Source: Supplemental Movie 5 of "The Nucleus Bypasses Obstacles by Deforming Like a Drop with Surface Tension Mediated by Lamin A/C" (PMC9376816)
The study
The authors culture migrating cells on arrays of thin, closely spaced vertical posts, with a bending stiffness similar to single collagen fibres, to study how nuclei behave at slender obstacles and what role the nuclear lamina protein lamin A/C plays.

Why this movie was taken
It shows wild-type mouse embryonic fibroblasts (MEFs), the comparison for a separate movie of Lmna-/- MEFs, which lack lamin A/C. White: nuclei stained with the live DNA dye NucSpot Live 650. Red: rhodamine-labelled microposts (about 1 µm wide, arranged in circular patterns, with gaps smaller than a typical nucleus). Single panel. The printed clock runs from 00:00 to 07:00 h over 43 frames, about 10 min apart if evenly spaced. The printed scale bar is 20 µm (the supplement's legend says 5 µm). The wild-type identification rests on the file's caption and the supplement; the frames carry no genotype label, and the Lmna-/- movie uses the same colours.

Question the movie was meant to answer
What happens to the shape and movement of wild-type nuclei when they meet microposts?

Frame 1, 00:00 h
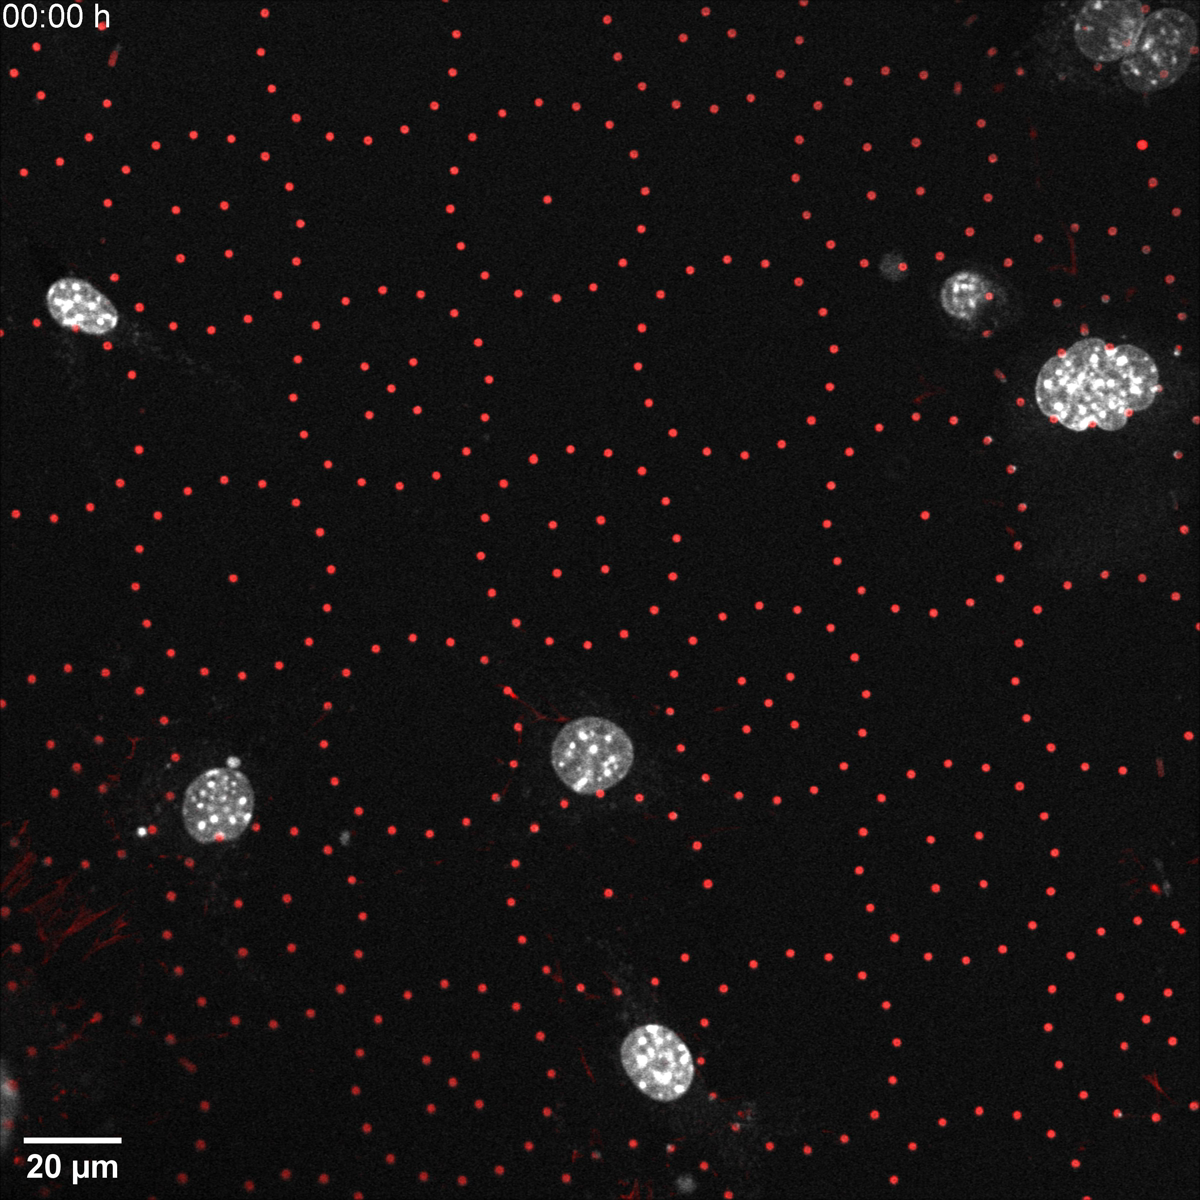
These are wild-type fibroblasts crawling through a field of slender, flexible posts, each cell having to bring its nucleus, the bulkiest organelle, past them. NucSpot shows only DNA; the bright foci are probably chromocenters, the clustered pericentromeric heterochromatin typical of mouse nuclei. The cell bodies are at most faintly stained, so the forces must be inferred. In fibroblasts generally, actomyosin and microtubule motors move the nucleus through LINC complexes, while the lamina, especially lamin A/C, resists deformation and keeps the surface under tension. The movie tests whether a nucleus with normal lamin A/C dents, bends the posts or slides past, and whether it recovers its shape.

At the start, most nuclei are smooth and round or oval. By the printed scale bar the round ones are roughly 16 µm across, about twice the 8 µm spacing of neighbouring posts in a ring, so crossing a ring there means contact; wider gaps elsewhere may let them by. The central and lower-left nuclei each touch a post at their edge with barely a dent. The exception is a much larger nucleus, possibly polyploid, whose lobed outline has posts seated in its clefts: wild-type nuclei can therefore be indented. Two small DNA-positive bodies lie beside the lower-left nucleus, perhaps micronuclei. Rhodamine-positive fibrils near some cells may be post coating pulled off and remodelled by cell traction. One frame cannot show movement or recovery.

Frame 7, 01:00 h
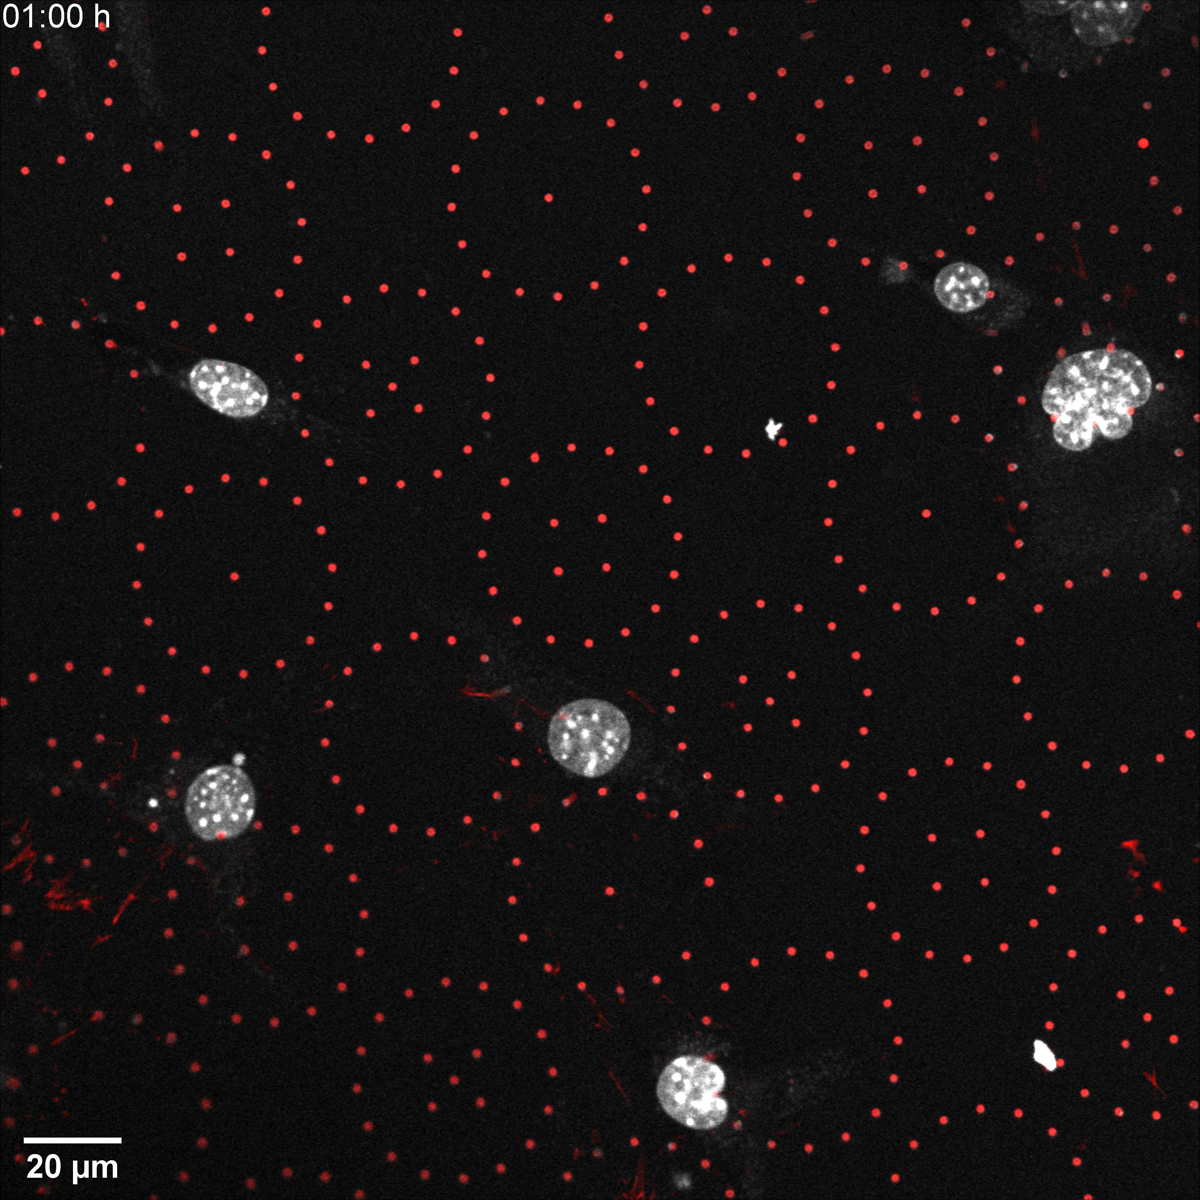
Wild-type nuclei are now being driven against the posts, and they yield only where a post touches them. The lower nucleus advances about 10 µm, flattens against two neighbouring posts by 00:40, then folds deeply around one of them on its leading side by 01:00. The other only grazes its flank and is pushed aside by about 1 µm, while the post in the notch hardly moves. The load is thus probably shared between a bending post and a denting nucleus. The giant nucleus squeezes lobes between the posts below it while the dent on its opposite edge shallows as it moves away from its post there. This suggests elastic recovery, probably from lamina tension, though pressure redistributed inside the nucleus could contribute.

The oval nucleus travels roughly 35 µm in the hour without a lasting dent, its faintly stained cell body stretched along its path. It grazes posts but leaves through a gap of about 13 µm, wider than its 10 µm short axis. The central nucleus loses its post contact and stays round, while the lower-left one barely moves. Contact under load, rather than mere proximity, seems to set the shape.

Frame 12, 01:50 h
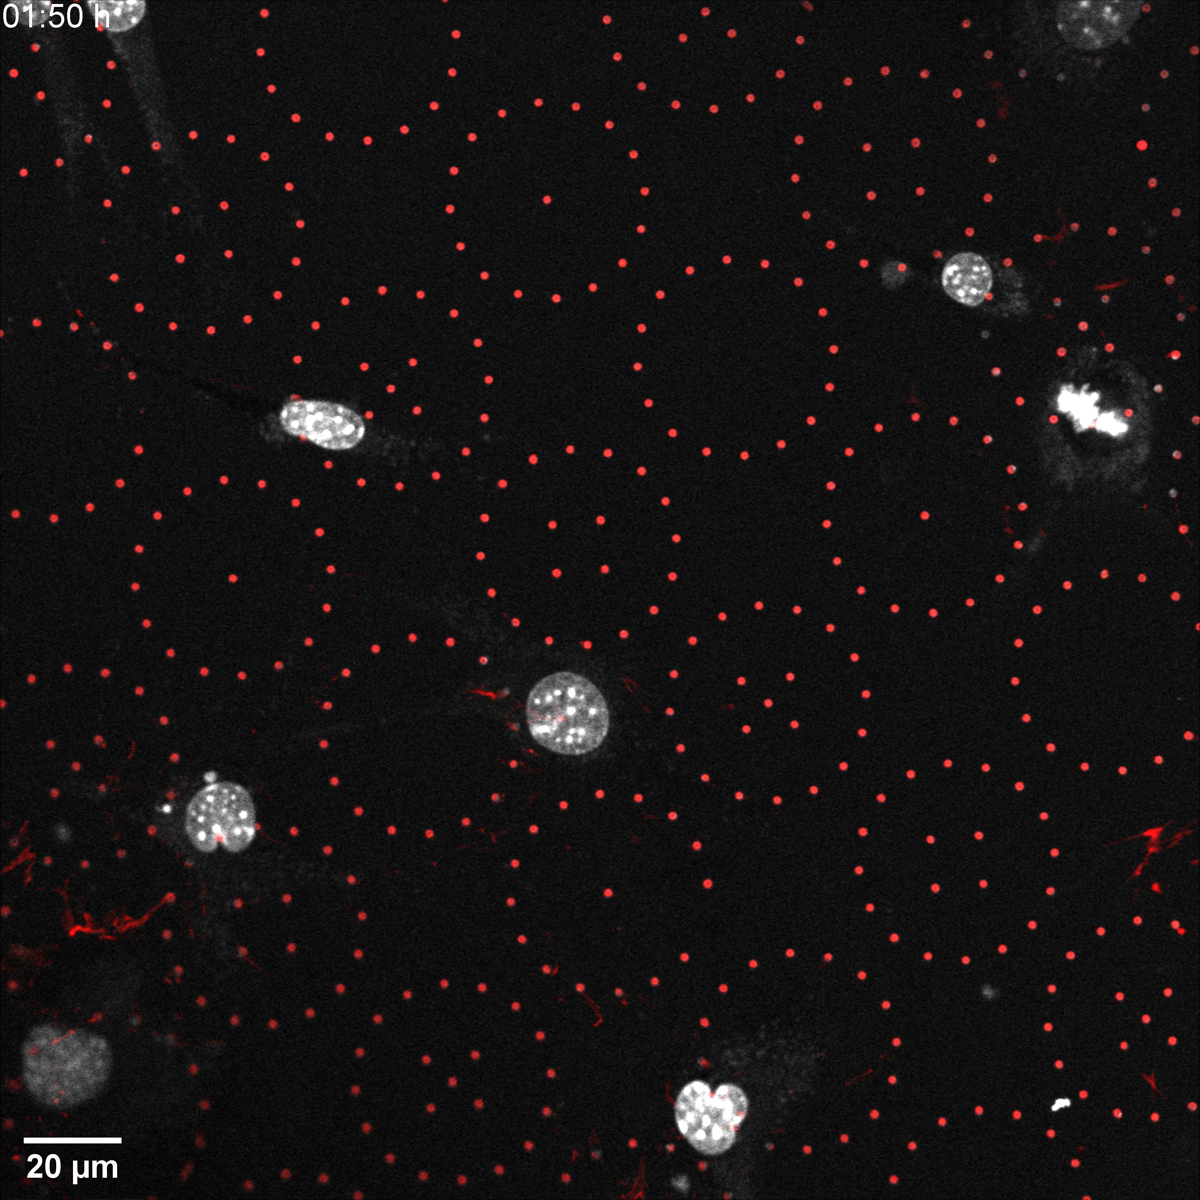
The giant nucleus turns out to have been entering mitosis. Its outline smooths around the posts by 01:20, its chromatin condenses into a crescent by 01:30 and lies in an irregular, plate-like mass by 01:50 inside a rounding cell, consistent with prometaphase to metaphase. Mitotic kinases normally dismantle the lamina at this stage, so the smoothing at 01:20 cannot be read simply as lamina recoil, and replicated DNA may explain part of the nucleus's size.

The oval nucleus gives a cleaner test. It advances about 20 µm and threads a gap of roughly 8 µm: its tip meets both posts at 01:30, it is pinched into a shallow waist at 01:40, and by 01:50 most of it is through, its front smooth again. Such quick, local rebound fits an intact, tense lamina.

The lower-left nucleus, in contact with one post since the start, sinks onto it, and the shallow dent becomes a notch over 1 µm deep from 01:40. The lower nucleus shifts about 4 µm past its post between 01:40 and 01:50, and its chromatin pattern turns about 95° counterclockwise together with the cleft, which ends up on its trailing side. It seems to pivot around the post it is folded on rather than losing one dent and forming another.

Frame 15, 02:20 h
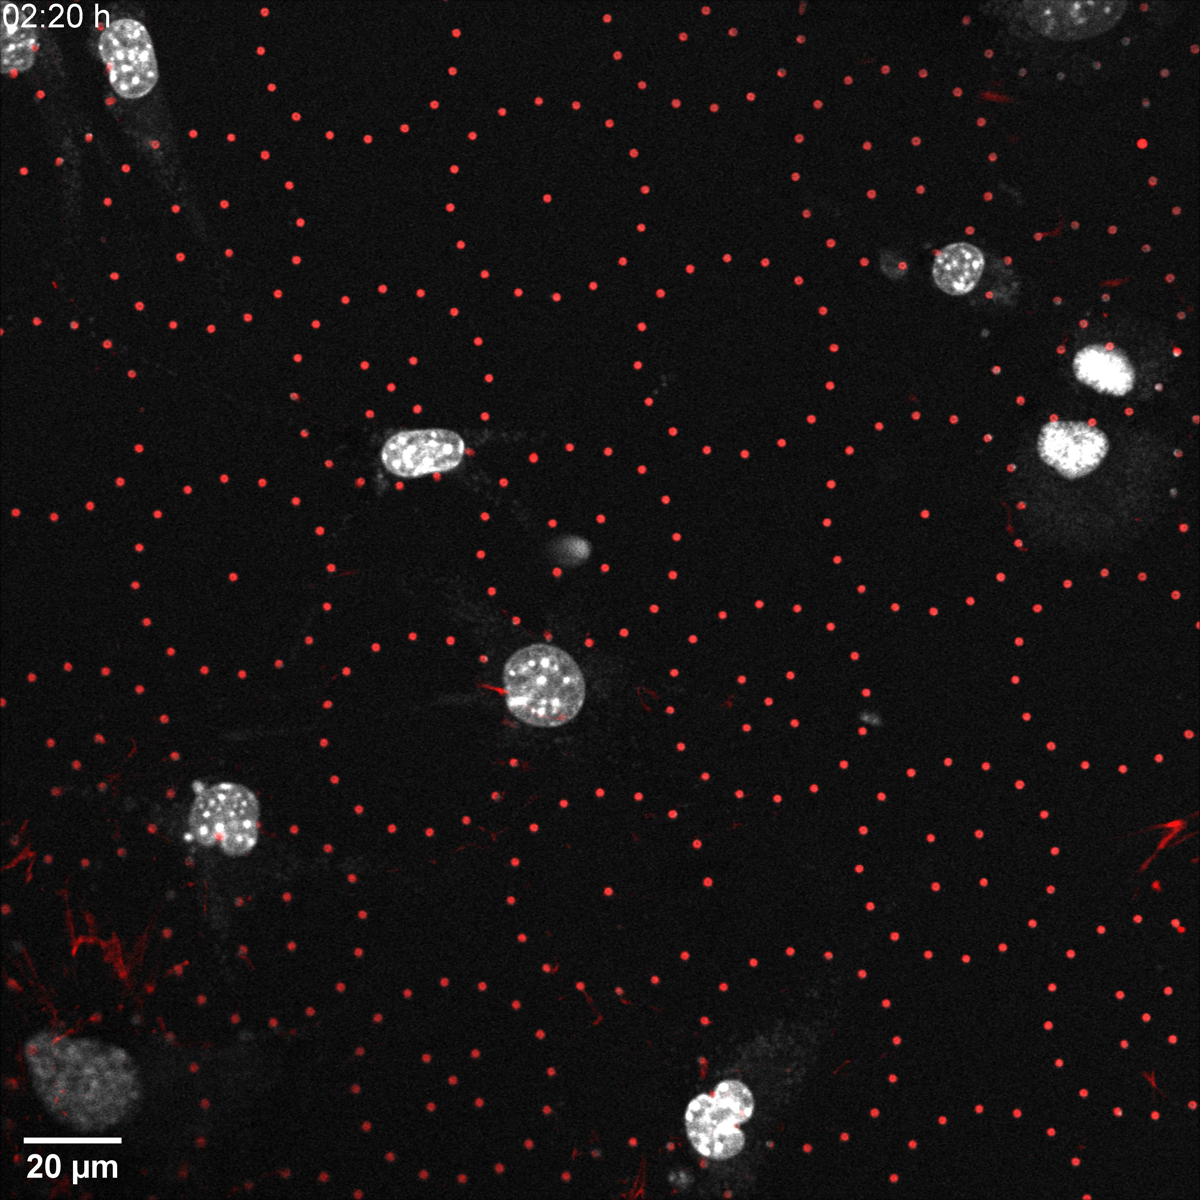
The mitotic cell divides despite its posts. The chromatin is still one mass at 02:00, but two compact bars lie about 15 µm apart by 02:10, placing anaphase within those ten minutes. By 02:20 both masses have broadened into ovals with posts lying between them, suggesting early decondensation. Lamina reassembly probably accompanies this, but DNA dye cannot show it.

The lower nucleus presses a rounded lobe between two posts on the side where its faint cytoplasm extends. Its two clefts now frame a narrow neck while the nucleus as a whole barely advances, suggesting a slow, sustained pull or push. It tolerates this strong local indentation without breaking up; small ruptures of its envelope would not show with a DNA dye.

The oval nucleus travels about 20 µm, turning as it goes. It stays smooth, apart from a slight hollow where its side meets posts, so gliding and glancing contact spare it deep folding. The central nucleus drifts about 7 µm and remains round, while the lower-left nucleus keeps its single-post notch. A new upper-left nucleus enters behind a long, faintly stained extension, already waisted where posts touch its side. Near the lower-left edge a large pale nucleus, in view since about 01:30, lengthens to about 26 µm, tapering toward a post behind it.

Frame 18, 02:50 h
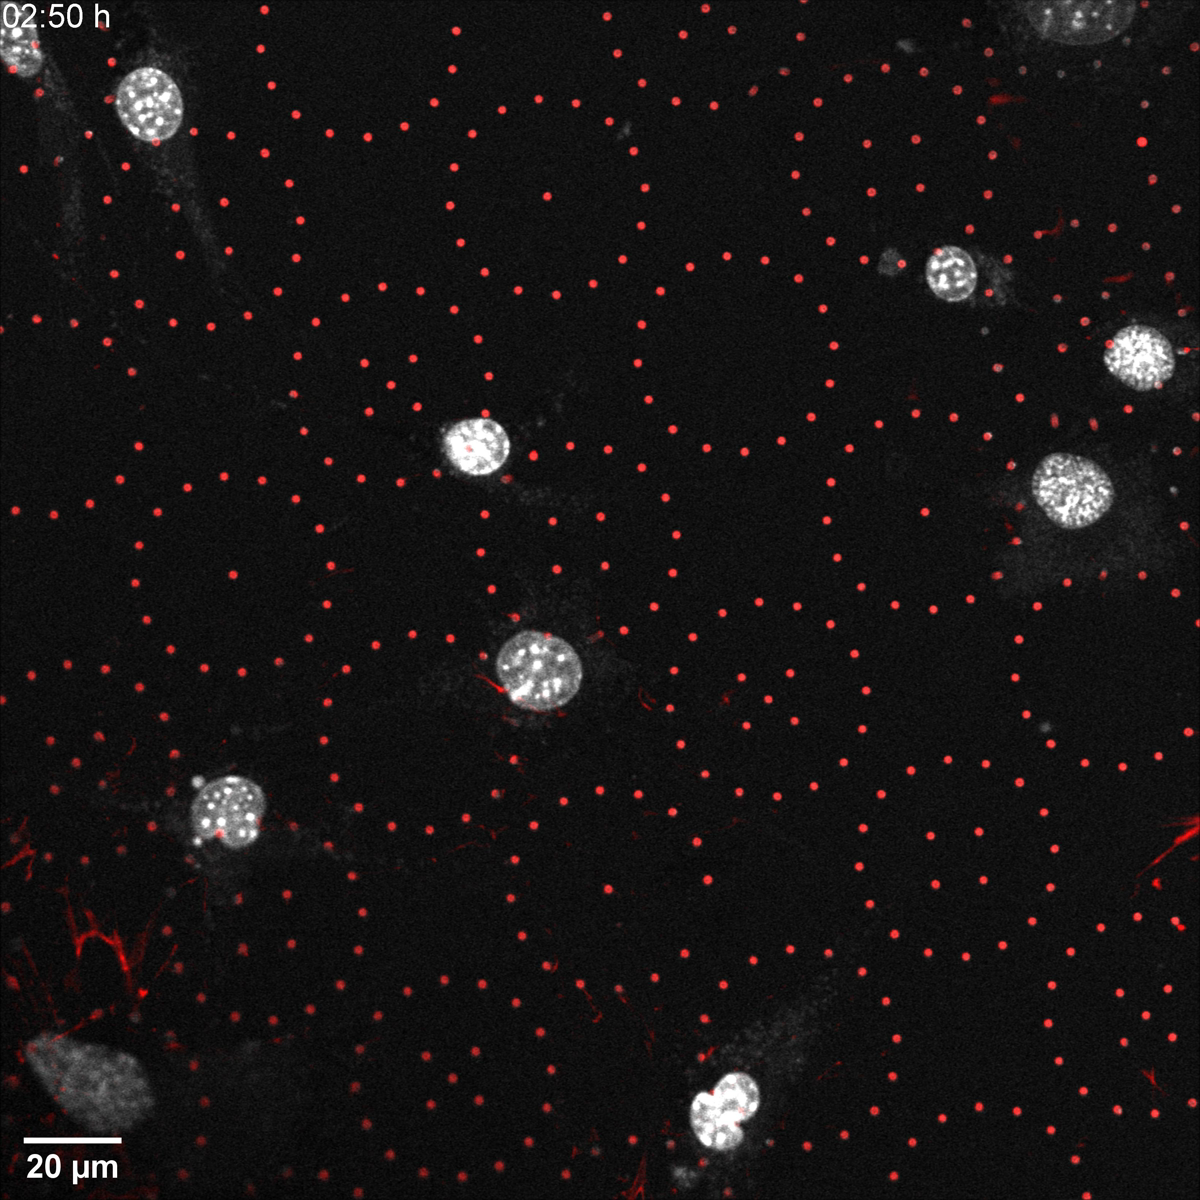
Both daughter cells are rebuilding interphase nuclei as they move apart. Their chromatin opens from dense, nearly uniform masses into a granular network, and both nuclei grow by about 40% in area within half an hour, the lower one from about 140 to 200 µm². The nuclei end about 30 µm apart, almost twice their earlier separation, while the lower daughter's cytoplasm spreads away from its sister. Two posts between them now look smeared, probably bent by cell traction. The smooth outlines fit envelope reassembly, with import probably driving the swelling, though lamin A/C itself is unseen.

The oval nucleus meets a post nearly head-on: its leading end is notched at 02:30, but by 02:40 the outline has closed and by 02:50 it has shortened and rounded, with the post inside its outline. It may have closed around the post or ridden over it; this view cannot distinguish these. The upper-left nucleus advances about 11 µm and loses its shallow waist, again consistent with elastic recovery. The lower nucleus stays bilobed around its posts, so sustained contact continues to hold its deformation. The large pale nucleus at the lower-left edge is drawn into a teardrop nearly 30 µm long, its narrow tip still at a post, so part of it is probably held back while the rest advances.

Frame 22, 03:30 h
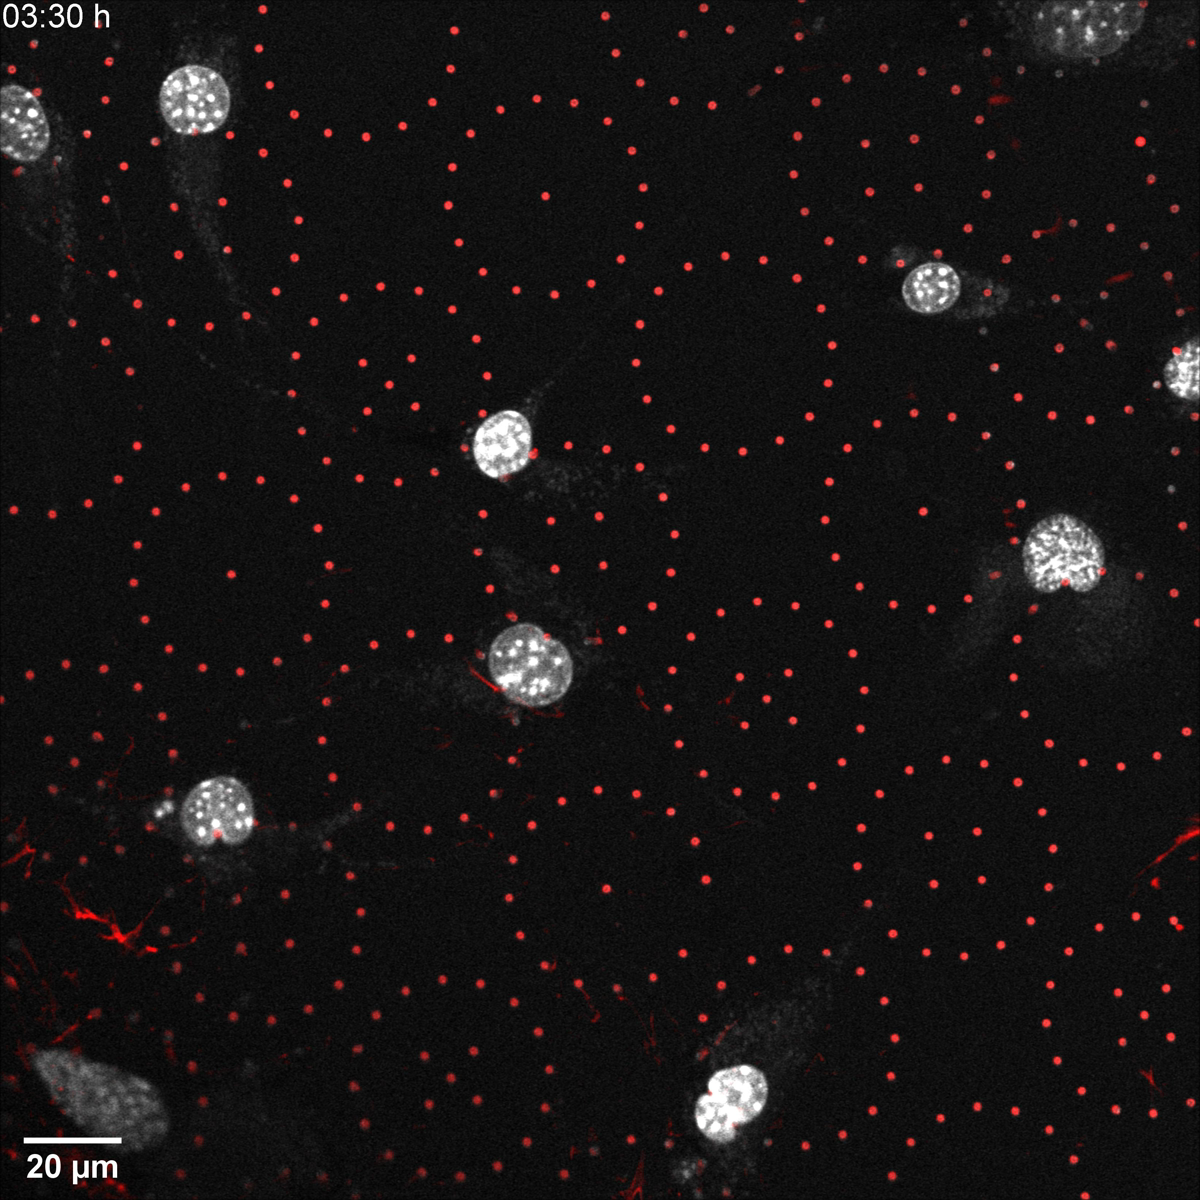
The daughter nuclei now meet posts themselves, and both dent within about 80 minutes of anaphase. The lower one travels about 13 µm behind its spreading cytoplasm and stays smooth until it reaches a ring of posts at 03:10. It flattens there by 03:20, and by 03:30 a post sits in a sharp notch on its leading side. The upper one is notched by 03:10, before leaving the field. Their chromatin is still finely granular; a lamina still maturing could make them softer, but older nuclei dent similarly. The smeared posts between the sisters become round again as the cells depart, supporting elastic bending under traction.

The oval nucleus completes its head-on passage: the post that entered at its front reaches its trailing edge by 03:10 and lies outside by 03:30. It leaves no lasting dent although it crossed the whole nucleus. The lower nucleus's lobe nearest its cytoplasm has grown relative to the other, suggesting slow transfer of contents through the neck. The lower-left nucleus keeps its notch, while the central one acquires a shallow dent. The pale teardrop nucleus lengthens to about 31 µm as its front advances and its tip only begins to leave its post.

